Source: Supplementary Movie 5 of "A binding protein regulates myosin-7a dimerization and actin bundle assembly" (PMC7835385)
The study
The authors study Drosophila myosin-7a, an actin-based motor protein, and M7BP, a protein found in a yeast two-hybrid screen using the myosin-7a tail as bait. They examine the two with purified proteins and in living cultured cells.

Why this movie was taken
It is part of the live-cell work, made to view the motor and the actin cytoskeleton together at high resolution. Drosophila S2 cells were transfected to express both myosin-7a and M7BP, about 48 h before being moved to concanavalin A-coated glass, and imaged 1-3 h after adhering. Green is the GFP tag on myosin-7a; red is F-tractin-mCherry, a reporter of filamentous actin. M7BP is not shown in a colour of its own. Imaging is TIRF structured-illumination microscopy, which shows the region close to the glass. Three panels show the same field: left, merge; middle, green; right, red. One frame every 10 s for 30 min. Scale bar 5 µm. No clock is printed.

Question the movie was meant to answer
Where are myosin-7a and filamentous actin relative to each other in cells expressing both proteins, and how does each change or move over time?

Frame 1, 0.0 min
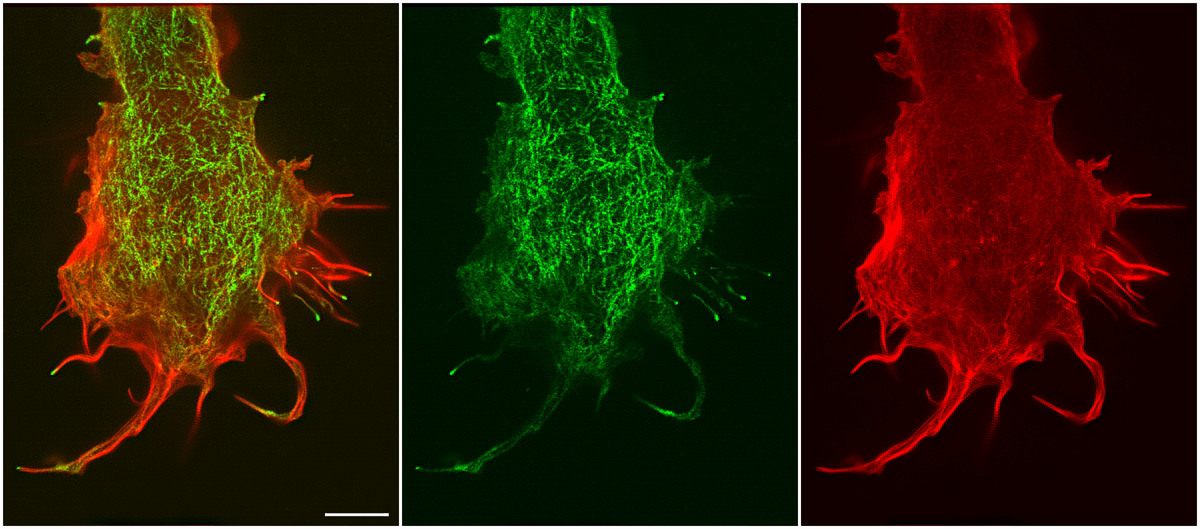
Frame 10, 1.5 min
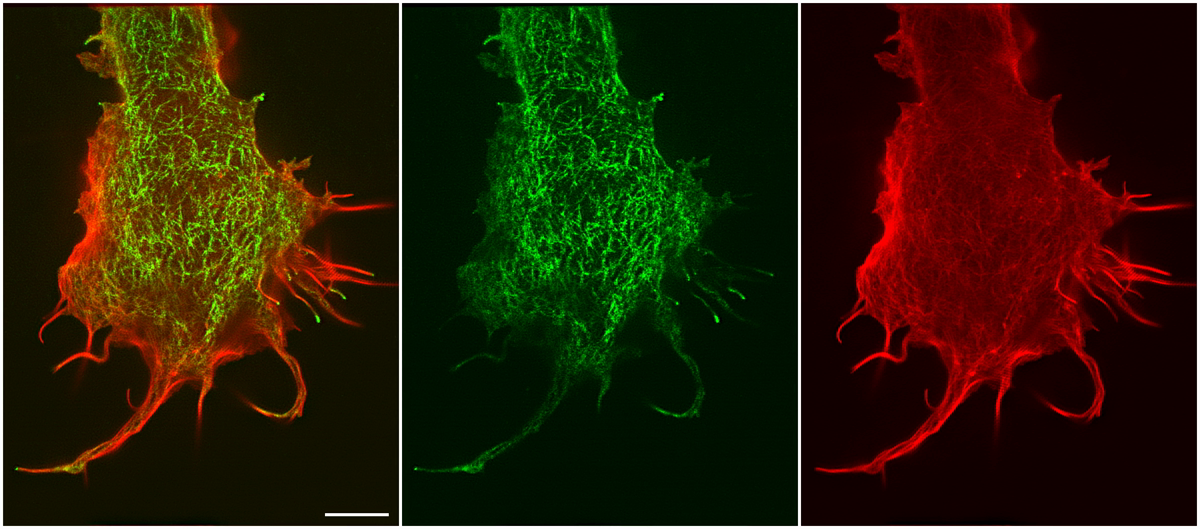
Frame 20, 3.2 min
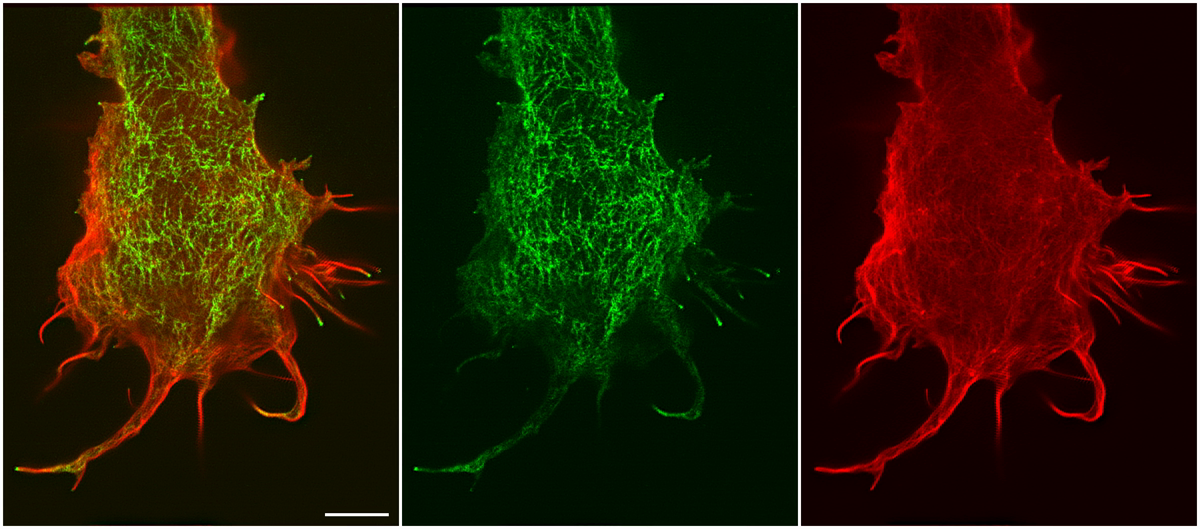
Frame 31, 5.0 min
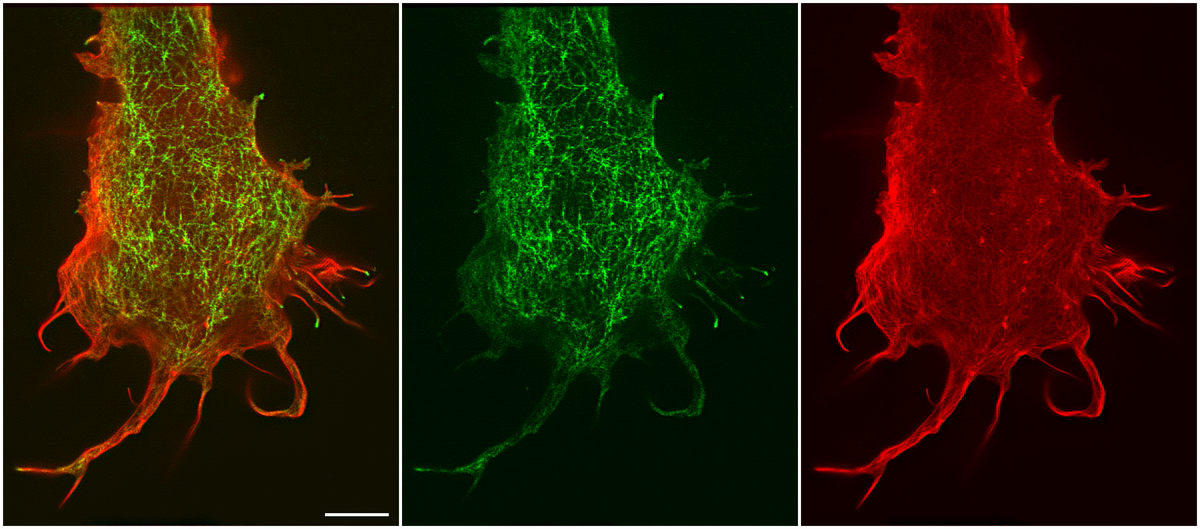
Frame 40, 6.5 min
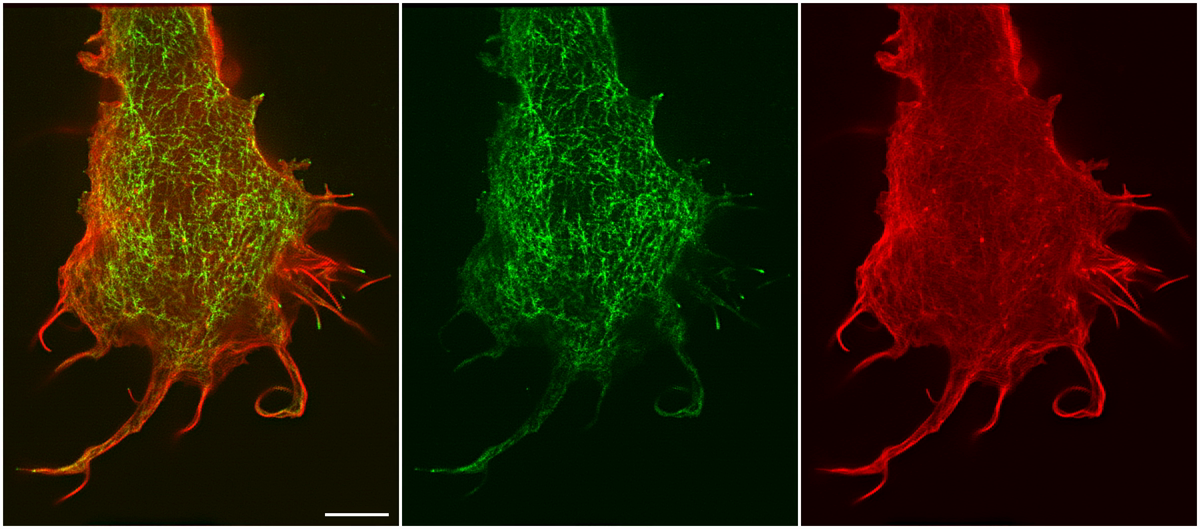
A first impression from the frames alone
Motor loading appears to trail actin assembly. The earlier measurements in the notes give a fine-pattern motor-actin correlation of about 0.45-0.5. The motor pattern matches actin from the preceding 10-60 s better than actin in the following 10-60 s, in four of five regions. Simple co-localisation would not predict this asymmetry. Filaments may form first and then recruit or activate myosin-7a-M7BP, or the motor may outlast or stabilise older filaments. Sequential channel exposure within a frame is unlikely to explain a lag of tens of seconds, but unequal noise, probe kinetics or different pattern persistence could bias it.

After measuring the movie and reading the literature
Motor pattern follows actin in one cell
In the body of one fly cell, the pattern of the motor myosin-7a tends to change some 10-30 seconds after the actin pattern changes, both when actin brightens and when it fades; whether actin recruits the motor was not tested.

The tests that would establish cause could not be run: no tag swap, second actin probe, inert GFP actin binder, drug or second cell is available. What follows is timing in one cell.

Does the motor gather actin, or load onto actin already there? In the body of this cell, expressing myosin-7a and M7BP, the actin pattern tends to change first. In six of six body regions motor resembles earlier actin more than later actin, in 97-100% of frame pairs and all five-minute windows. Motor change correlates with actin change in the same frame and for about 40 s afterwards, hardly at all beforehand. The order holds on rises and falls. The phase fits an immediate part plus one relaxing over about 30 s.

Single events agree but are sparse. Only 139 of 498 motor rises and 221 of 650 falls had a paired actin step, about half as many by chance. Actin came first in 97 and 141, against 34 and 41 at displaced places, where earlier and later were equal.

The foreseen artefacts fail. Unequal noise gives no lag and an imposed lag is recovered; registration, clipping and puncta do not matter. Tail and filopodia in the same frames show no lag and the curl is slightly reversed. Giving their green channel the fitted filter would have produced an obvious shift, so a slow green channel is not the cause.

The simplest reading, inferred, is that motors take about half a minute to populate and clear local actin. Lagged regression supports mainly actin-to-motor influence in the body, with a small return. That direction does not generalise: it is unresolved in the tail and reversed, unresolved, in the curl. Phase is also smaller where motor is scarce. Motor prolonging actin is neither supported nor excluded. A red rise may be assembly, bundling or approach to the glass, F-tractin may favour some filaments, and a shared upstream signal fits equally.

The paper describes bundle emergence as in temporal and spatial register with motor, and its Fig. 6 legend notes less motor on new edge actin. Supplementary Fig. 5 has no actin channel. Nearest elsewhere, Dictyostelium myosin-7 needs actin polymerisation for cortical recruitment but rises together with actin. The measured lag is what is new, as a new case of a known kind. None of the other four movies can repeat it; motor and M7BP in Movie 4 show almost none.

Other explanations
Probe kinetics, about 20%: F-tractin may brighten on some filaments first while the motor tracks total actin without delay. No second probe. Weakly against: red does not drop faster under high motor. Not excluded.
Common upstream signal setting actin first and motor later, about 15%: fits everything, untested.
TIRF depth, about 8%: red reaches slightly deeper, so approaching structures show red first. Against: on leaving, red should then fade last, but motor does; disassembly in place could hide this.
Time filtering, compression or exposure order, about 3%: the separately placed merge panel gives the same asymmetry; Methods give a constant Wiener filter per frame. Protrusions have no lag, and that test is sensitive: giving their green channel the fitted 30 s filter produces 14-28 degrees in tail and filopodia and shifts the curl from -9 to 0 up to +6 to +19; a one-frame delay gives up to 85 degrees.
Unequal noise or persistence, about 1%: controls give 0.
Misregistration plus flow, about 2%: checks.
mCherry bleaching on filaments, about 1%: red is steady and rises lag too; display rescaling cannot be excluded.

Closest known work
PMC8352590 (opened), nearest: Dictyostelium myosin-7 needs actin polymerisation and VASP to reach the cortex; latrunculin, cytochalasin and CK-666 reduce it. Same: a filopodial myosin-7 depends on actin. Differs: drugs and mutants, and motor and actin rise together at the leading edge, with no lag in the passages read. PMC7835385 (source, opened): same cell, "in register", no lag or direction. PMC11378911 (opened): myosin-2 peaks minutes after Rho; other motor, reference and time scale. PMC5865161 and PMC6684269: abstracts only. Left as new: the sign, size and shape of an actin-to-motor lag for myosin-7a with M7BP, in one cell.

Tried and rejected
Rejected as sole causes: unequal noise, persistence, drift, misregistration with flow, compression, a time-filtered green channel, bright puncta, trends over the movie. A fixed delay fits worse than immediate plus slow. Withdrawn: any general actin-to-motor direction, since tail and curl do not support it. Motor prolonging actin: non-monotonic, unresolved. Background patches were no clean filter test because one contained moving structures. Rigid motion dominates protrusions, so their zero lag tests the instrument and does not show instantaneous loading.

